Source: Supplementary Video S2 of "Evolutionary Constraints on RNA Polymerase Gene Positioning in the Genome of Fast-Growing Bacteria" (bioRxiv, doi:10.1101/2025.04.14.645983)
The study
The authors move the rplKAJL-rpoBC locus, which includes the genes for the β and β' subunits of RNA polymerase, to other places in the V. cholerae genome, and test what its position does to the cells. The relocated strains are called movants.

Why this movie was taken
It is one of four time-lapses (parental strain and three movants), taken because optical-density growth curves cannot tell slower growth from cell death or changed cell shape. This strain, Tnp+35, carries the locus about 35 kbp from its original position, on the main chromosome. Live cells were grown in LB, diluted, placed in an LB-agar layer and filmed at 37 °C with a 60X optical microscope. Grey-scale transmitted light, no fluorescent marker; single panel. One image every 2 min; the printed clock runs from 0 to 94 min. Focus was adjusted by hand between images. Scale bar 5 µm. The paper does not identify the dark round spots or small bright particles in the background.

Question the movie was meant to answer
How do individual cells of this strain grow and divide over time, and are there any abnormal divisions or cell deaths?

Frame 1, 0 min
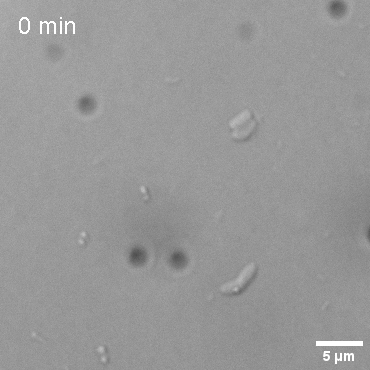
These are live *Vibrio cholerae*, curved Gram-negative rods embedded in LB-agar at 37 °C, where rich medium normally lets cells lengthen, replicate and segregate two chromosomes, then pinch in two at mid-cell by FtsZ-guided septation. Growth rate depends on making ribosomes and RNA polymerase. In fast-growing bacteria, overlapping replication rounds give genes near the origin more copies than genes near the terminus, so moving rplKAJL-rpoBC (ribosomal proteins plus the β and β' subunits) could alter expression by changing gene dosage. In Tnp+35 the locus has moved only about 35 kbp, so I would expect a small dosage change and near-normal growth; the movie tests this cell by cell, separating slow growth from lysis, filamentation or failed division.

At the start, two groups of cells are in focus. Two short rods, about 2.5 µm each, lie side by side, probably recent sisters, though chance contact is possible. The other group is about 5 µm long and bent near its middle, which suggests a cell late in division or two daughters still joined end to end; one frame cannot tell which. Both groups have smooth, intact outlines, with no swelling or ghost-like loss of contrast. The dark round spots and tiny particles remain unidentified, so I don't count them as cells.

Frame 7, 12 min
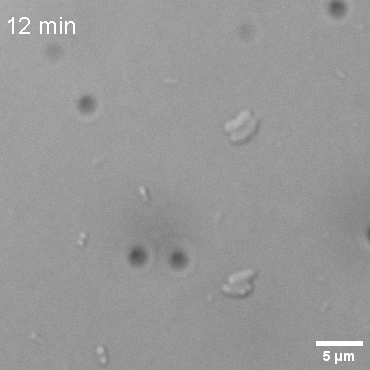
The bent cell has resolved into two separate daughters, which settles the earlier uncertainty: it was already late in division or a pair still joined end to end. The daughters keep their end-to-end, bent arrangement through 8 min, then by 10 min one has slipped past the other, and by 12 min they lie side by side, each about 3 µm long. Slow preparation followed by abrupt release fits the last step of division, when amidases cut the septal peptidoglycan holding the new poles together. Elongation against the surrounding agar probably stored the force that pushed them alongside each other.

The other pair stays in contact and lengthens by roughly 15–25%, so these cells are adding biomass. One now has a slight bend or waist near its middle, too weak to call constriction. The side-by-side placement seen in the new daughters supports, but does not prove, that these two are sisters. No cell lyses or divides abnormally; the uneven outline of the lower new daughter may reflect an attached bright particle.

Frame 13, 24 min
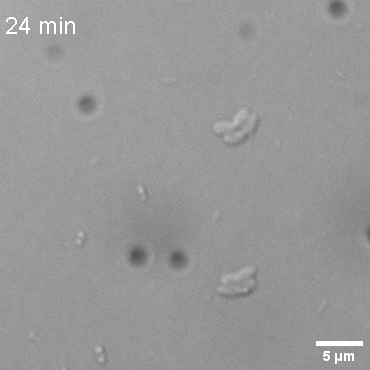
All four cells are still building mass, and the older pair is now entering division. The rods lengthen by roughly 30–40% in 12 min, steadily and without a pause: the kinked older cell is now about 4.4 µm along its bend, while the upper cell of the younger pair is about 3.7 µm. If growth is exponential, that corresponds to a doubling time of about 25–35 min, a rough figure because the edges are soft. So ribosome and RNA polymerase supply is clearly supporting growth in this movant.

In the older pair, the weak bend noted at 12 min deepens from about 16 min into a sharp mid-cell kink, making early constriction a better reading. FtsZ-guided septal wall synthesis is probably narrowing the middle while the elongating halves buckle there against agar and neighbour. Whether the septum has closed is unresolved. Its partner curves, and from about 20 min a slight notch marks the outside of the curve near mid-cell, so it is probably only a little behind.

The younger pair stays side by side; its upper cell shows a faint mid-cell waist only at the end, too recent to call. No cell lyses, swells or filaments.

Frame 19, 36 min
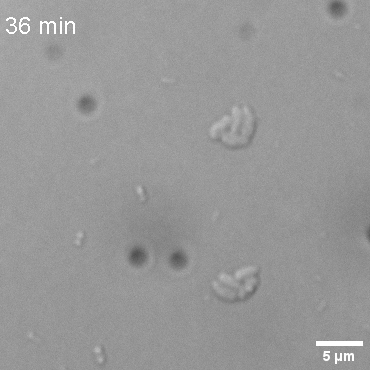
Division is now finishing in both pairs, and again each release is abrupt after a slow build-up. In the older pair, the kinked cell holds its shape until 28 min, then by 30 min its halves have swung apart: one lies along the partner, the other angles away. This settles the open question of septum closure, since halves that reposition independently are almost certainly separate daughters. The partner has probably divided almost in step with it. At 30–32 min a dark cleft separates a bean-shaped lower half from the rounded end of an upright half, so the J is better read as two daughters pressed together than as one bent cell. By 36 min their outer edge looks smooth again, so closure of that septum rests on the earlier cleft.

The younger pair follows about 4 min later. Its upper cell's waist deepens into a kink by 32 min, confirming the faint constriction, and by 34 min its halves have shifted apart. The lower cell also appears split or sharply buckled by 36 min. From the previous separation (8–10 min), one cycle takes about 24–26 min, matching the growth-based estimate. Daughters look similar in size, and I see no lysis, filament or minicell.

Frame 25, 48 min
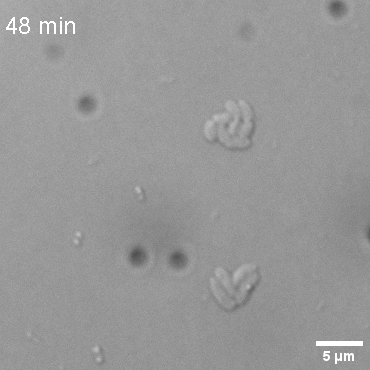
The daughters are in a new round of elongation, and the older family is already starting its next divisions. In the younger family, four rods now form a V with two cells in each arm, confirming that the lower mother did divide. Each rod has grown from roughly 2.5 to 3.5 µm, fitting the earlier doubling estimate. Each arm holds one daughter from each mother, with the V widening as the rods elongate against each other and the agar.

In the older family, the smooth outer curve of the J becomes a corner around 40–44 min. Its two daughters had probably parted by about 32 min, so the corner is best read as sliding: the lower daughter's end grows out past the base of the upright one. By 48 min the four rods are each about 4–5 µm long, and constriction is probably under way in most of them. The angled daughter has a deep notch, the upright one a mid-cell notch, and the inner one is sinuous. Cousins from both mothers therefore reach this stage together, which fits near-equal birth times, though crowding prevents a reliable count of septa. I see no lysis or filamentation.

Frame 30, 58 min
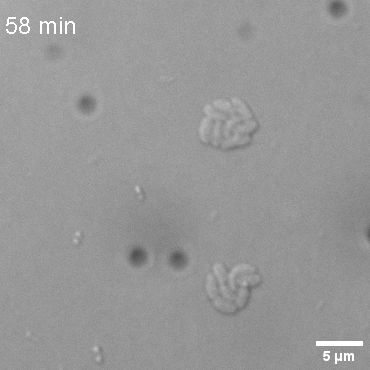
Both families now reach their next division, and release is again abrupt. In the older family, the notched and kinked cells at 48 min rearrange within one 2-min interval: the open cluster closes into a compact, rounded patch of short rods, supporting those kinks as constrictions. Several septa probably split nearly together, freeing daughters to pivot into the gaps. From 50 to 58 min the patch only expands slowly as its cells elongate. I estimate about eight cells, but packed boundaries prevent a firm count.

The younger family lengthens as a V until about 54 min. One arm then buckles, and by 58 min part of it has swung outward into a hook, probably daughters separating; the base of the other arm also looks newly partitioned, though closure there is unclear. Releases fall about 20 min after the last in the older family and 22–24 min in the younger, slightly faster than my earlier 24–26 min estimate, but close given 2-min sampling. No ghost, swollen cell or filament appears.

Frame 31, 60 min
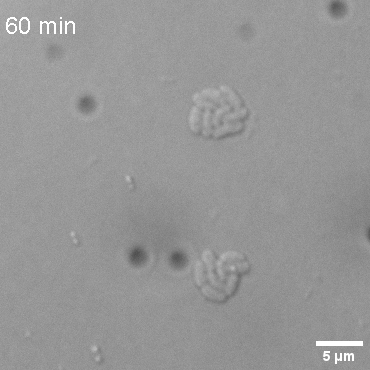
Both microcolonies keep building mass, with no new separation that I can confirm in these 2 min. In the older family, the packed rods keep the same neighbours and the patch widens by only a few percent. That is about what a 20–26 min doubling predicts for one interval, though it is close to the error of my edge estimates. In the younger family, the hooked arm looks slightly rounder and more closed, probably because its recently released cells are pressing back against their neighbours as they elongate. Septum closure at the base of the other arm is still unclear.

Both families jump together by about 1.7 µm, keeping their internal arrangement, so this is neither swimming nor cells pushing each other. Some bright particles jump with them while others stay behind, so it is not a whole-stage movement either: the agar carrying the cells probably slipped over a stationary surface. The older family leaves a faint rim where its edge lay before the slip, probably a trace on that surface, and I don't read it as lysis. The dark round spots have not moved at all, even during the slow drift of the sample before this, so they are probably in the optics and not cells.

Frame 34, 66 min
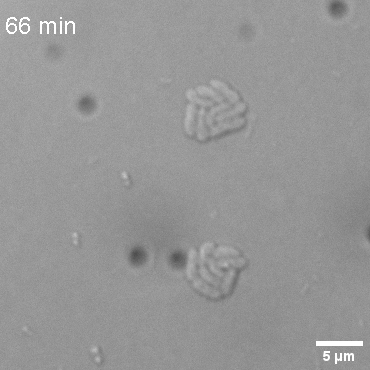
Both microcolonies are in a growth phase between divisions, with cells lengthening steadily and no abrupt release. In the older family, the patch covers roughly 20% more area than at 60 min, which corresponds to a doubling time near 22 min, so the movant is holding its earlier pace despite crowding. Its rods straighten and align into short parallel stacks, and their poles push out at the margin, making the rounded patch more angular. Elongating rods confined by agar probably slide and align this way because side-by-side packing relieves the pressure.

In the younger family, the gap of the V closes by about 64 min as the hooked arm's cells press against the other arm, turning an open group into a compact patch. The outermost rod now splays away at its free end, and a notch near its other end favours a completed division at that arm's base, though closure isn't certain. Cell outlines remain intact, without lysis, swelling or filamentation.

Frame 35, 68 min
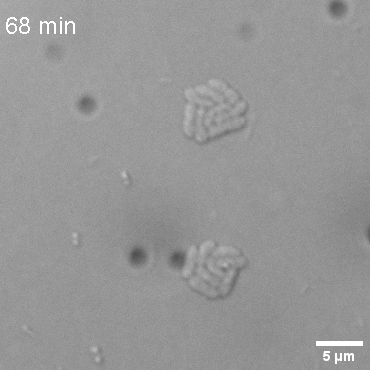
The younger family releases another pair of cells. The outermost rod, which at 66 min lay end to end with the cell at the arm's base, has pivoted in one interval: its inner end has swung outward by about 0.5 µm, leaving a step in the patch margin, while its free end now leans toward its neighbour instead of splaying away. An end that moves independently strengthens the case that the notch was a completed division. The septum may have closed as early as 58 min, with the poles held together by residual wall material or packing until growth pressure from the cells inside pushed them apart.

In the older family, the rods keep their arrangement and the patch grows only slightly. Several rods look more segmented, notably along the upper margin, which could be new mid-cell constrictions roughly 20 min after the constrictions seen at 48 min, but softer focus makes that tentative. I see no lysis, swelling or filamentation.

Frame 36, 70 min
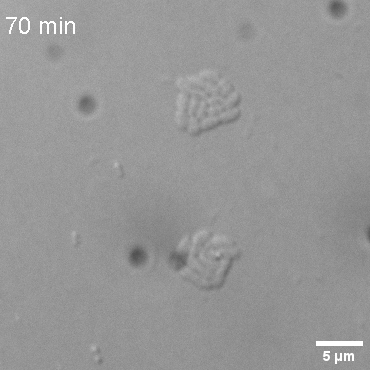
Many cells in the older family are probably entering or completing their next division. The segmentation suspected at 68 min persists and spreads, with short, bead-like units along the upper margin and in the interior. The rods along the straight lower edge and on the outer flank now carry mid-length notches too, so the round is reaching most of the patch. New mid-cell septa would produce this pattern, about 20 min after the constrictions seen at 48 min. Focus has shifted and softened the upper side, so I can't count completed divisions. The patch barely widens and its rods keep their neighbours, so there is no abrupt release.

The younger family also keeps its arrangement. Its outermost rod now overlaps a fixed dark spot after both families slipped together by another 1.3 µm, so the darkened lower half is not evidence of lysis. As at 60 min, several particles and the faint rim stay behind while the cells move, which again fits slippage of the agar over a surface. I see no lysis, swelling or filamentation in the visible cells.

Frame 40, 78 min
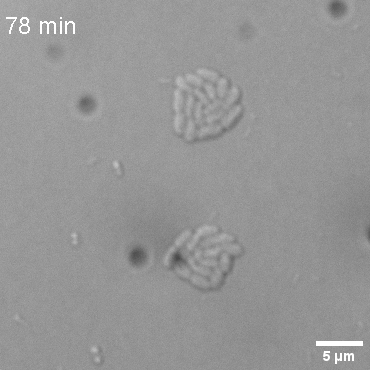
The older family has largely completed the divisions suspected at 70 min. The bead-like units persist and become distinct short rods, so they were mostly real septa, although sharper focus helps show them. The notched rods along the side and lower margins have likewise resolved into end-to-end daughters. I count roughly 16 cells, as expected after three rounds from two founders. The patch expands by about 25% in 8 min, implying a doubling time near 25 min. Its straight lower edge bows outward, probably because packed daughters push on the agar together, with little room for the abrupt pivoting seen earlier.

The younger family is entering the same phase. Its outermost rod has grown to about 4.5 µm and shows a faint mid-cell waist, while its intact outline beside the fixed dark spot further rules against lysis. On the opposite margin, a long edge breaks into shorter segments by 78 min, probably a new separation. No visible cell swells, filaments or becomes a ghost.

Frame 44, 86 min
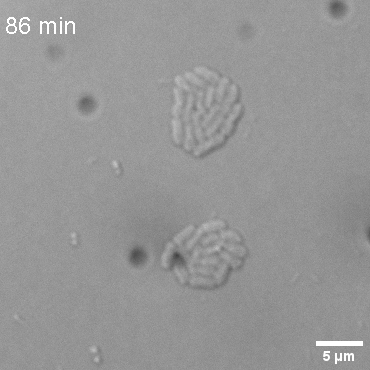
The older family is in the elongation phase after its last divisions, and its growth has become directional. The short daughters lengthen and line up in nearly parallel files, so the patch extends by about 22% along the cells' long axes while barely widening, and its rounded lower margin becomes a point by 82 min. Rods add wall along their length, so alignment turns cell growth into colony elongation, probably helped by sliding under confinement. Its area also rises by about 22%, a doubling time of roughly 27 min.

The younger family completes divisions. The outermost rod's waist becomes a clear break by 80 min and its daughters then angle apart, about 20–22 min after that rod's likely septum closure. On the opposite margin, an end-to-end file buckles between 78 and 80 min; one rod swings outward and the neighbours fan out. The bright interior point at 86 min is the particle that has ridden on this family since the founder at 0 min, dim around 78–80 min and clearer again now, so it is not a sign of cells newly tilting or overlapping. I see no lysis, swelling or filamentation.

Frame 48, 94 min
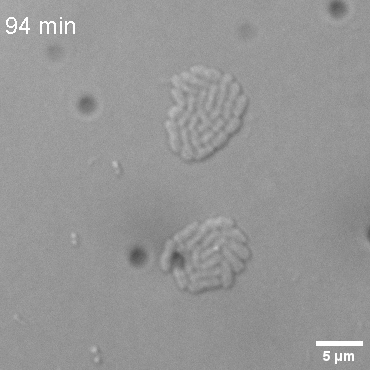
The older family is entering another division round, about 16–20 min after the last, while the younger family is mostly elongating, so the two remain out of step. In the older family, rods lengthen until about 90 min. A kink in the end-to-end file on one flank then gives way between 90 and 92 min, leaving a notch where its lower cells shift outward, and by 94 min many interior rods look short and bead-like. Septa probably became hinges that gave way under growth pressure, though closure can't be confirmed. The patch now widens by about 15% but lengthens by only 8%, so its earlier directional growth has stopped; its area gain of about 19% corresponds to a doubling time near 30 min, a little slower than before but within the error of one 8-min interval.

In the younger family, fanned rods lengthen and fill gaps at the margin. The bright particle fades around 90 min and brightens again by 94 min in the same place among the cells. Its changing brightness probably comes from focus, while the particle itself persists.

Across 94 min, I see no lysis, filamentation or clear failed division, but these are only two microcolonies.

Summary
*V. cholerae* rods convert LB into biomass, lengthen, and divide by a septum near mid-cell. RNA polymerase and ribosome supply helps set that pace, and this movant sustains rapid growth throughout. At 0 min there are two short rods and one bent group that separates at 8–10 min, so effectively two pairs. The older pair divides at about 30–32 min and the younger at about 34–36 min. Further rounds follow at about 48–50 and 54–58 min, then about 68–78 min in the older family and up to about 80 min in the younger. The older family goes from two cells to about 16 by 78 min, and by 94 min it appears to be entering another round.

Successive separations are about 20–26 min apart. Patch area doubles more slowly, in about 27–31 min, but soft edges enlarge small patches, so that figure is probably an upper bound. Early daughters release abruptly after slow kinking. Later, crowding turns release into buckling, sliding and alignment, and each pair becomes a compact patch of short rods. The molecular steps (FtsZ-guided septation, amidase cleavage) are known from other work; the frames show only their mechanical result.

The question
The movie answers this clearly for these two families and only partly for the strain. Cells lengthen steadily, divide into daughters of similar size, and go on dividing: compare 0, 36, 60, 78 and 94 min. I see no lysis, swelling, filament, minicell or clear failed division. The dark area in the younger patch at 70 and 94 min is a fixed spot that the patch slid and grew across, so it isn't evidence of death, although it hides part of the patch. The jumps at 60 and 70 min are probably the agar slipping, not cell movement. Crowding and focus changes make late counts uncertain, and brief or rare defects could be missed.

Four families in the parental movie double their area in about 30–35 min by the same outline measure, if its frames are also 2 min apart (its clock is unreadable). So these two movant families show no sign of slower growth, as expected for a small move. The one microcolony of the Tnp+1120 movant doubles in about 45 min, so the measure can register slow growth, although that film starts with more cells. Two families are too few to establish equality, and nothing here reports RNA polymerase dosage.

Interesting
1. Daughters separate by sudden hinging within one 2-min interval (8–10, 28–30, 48–50 min). Septal wall may hold poles together until growth stress breaks it. The abruptness is fairly certain, the mechanism isn't. Second-scale imaging with membrane and wall labels, in softer agar or amidase mutants, would test it.

2. Relatives divide nearly together for about three rounds while the two families stay offset. In the older family both founders divide by about 30–32 min and their daughters release together at 48–50 min. Shared birth times probably explain this, with inherited size or expression possible. Confidence is moderate because later counts blur. Tracking many lineages with a segmentation label, in movant and parent, would show how fast synchrony decays.

3. One bright particle rides with the younger family throughout. It lies on the bent founder at 0 min, stays with one daughter after 8–10 min, sits beside the arm that buckles at 52–58 min, and ends inside the patch at 94 min, dimming when focus changes. Its continuity is fairly certain; its nature isn't. It could be debris stuck to the cell surface or a dense inclusion. Either way the family grows and divides around it. Z-stacks with a membrane dye would show whether it is outside or inside a cell.

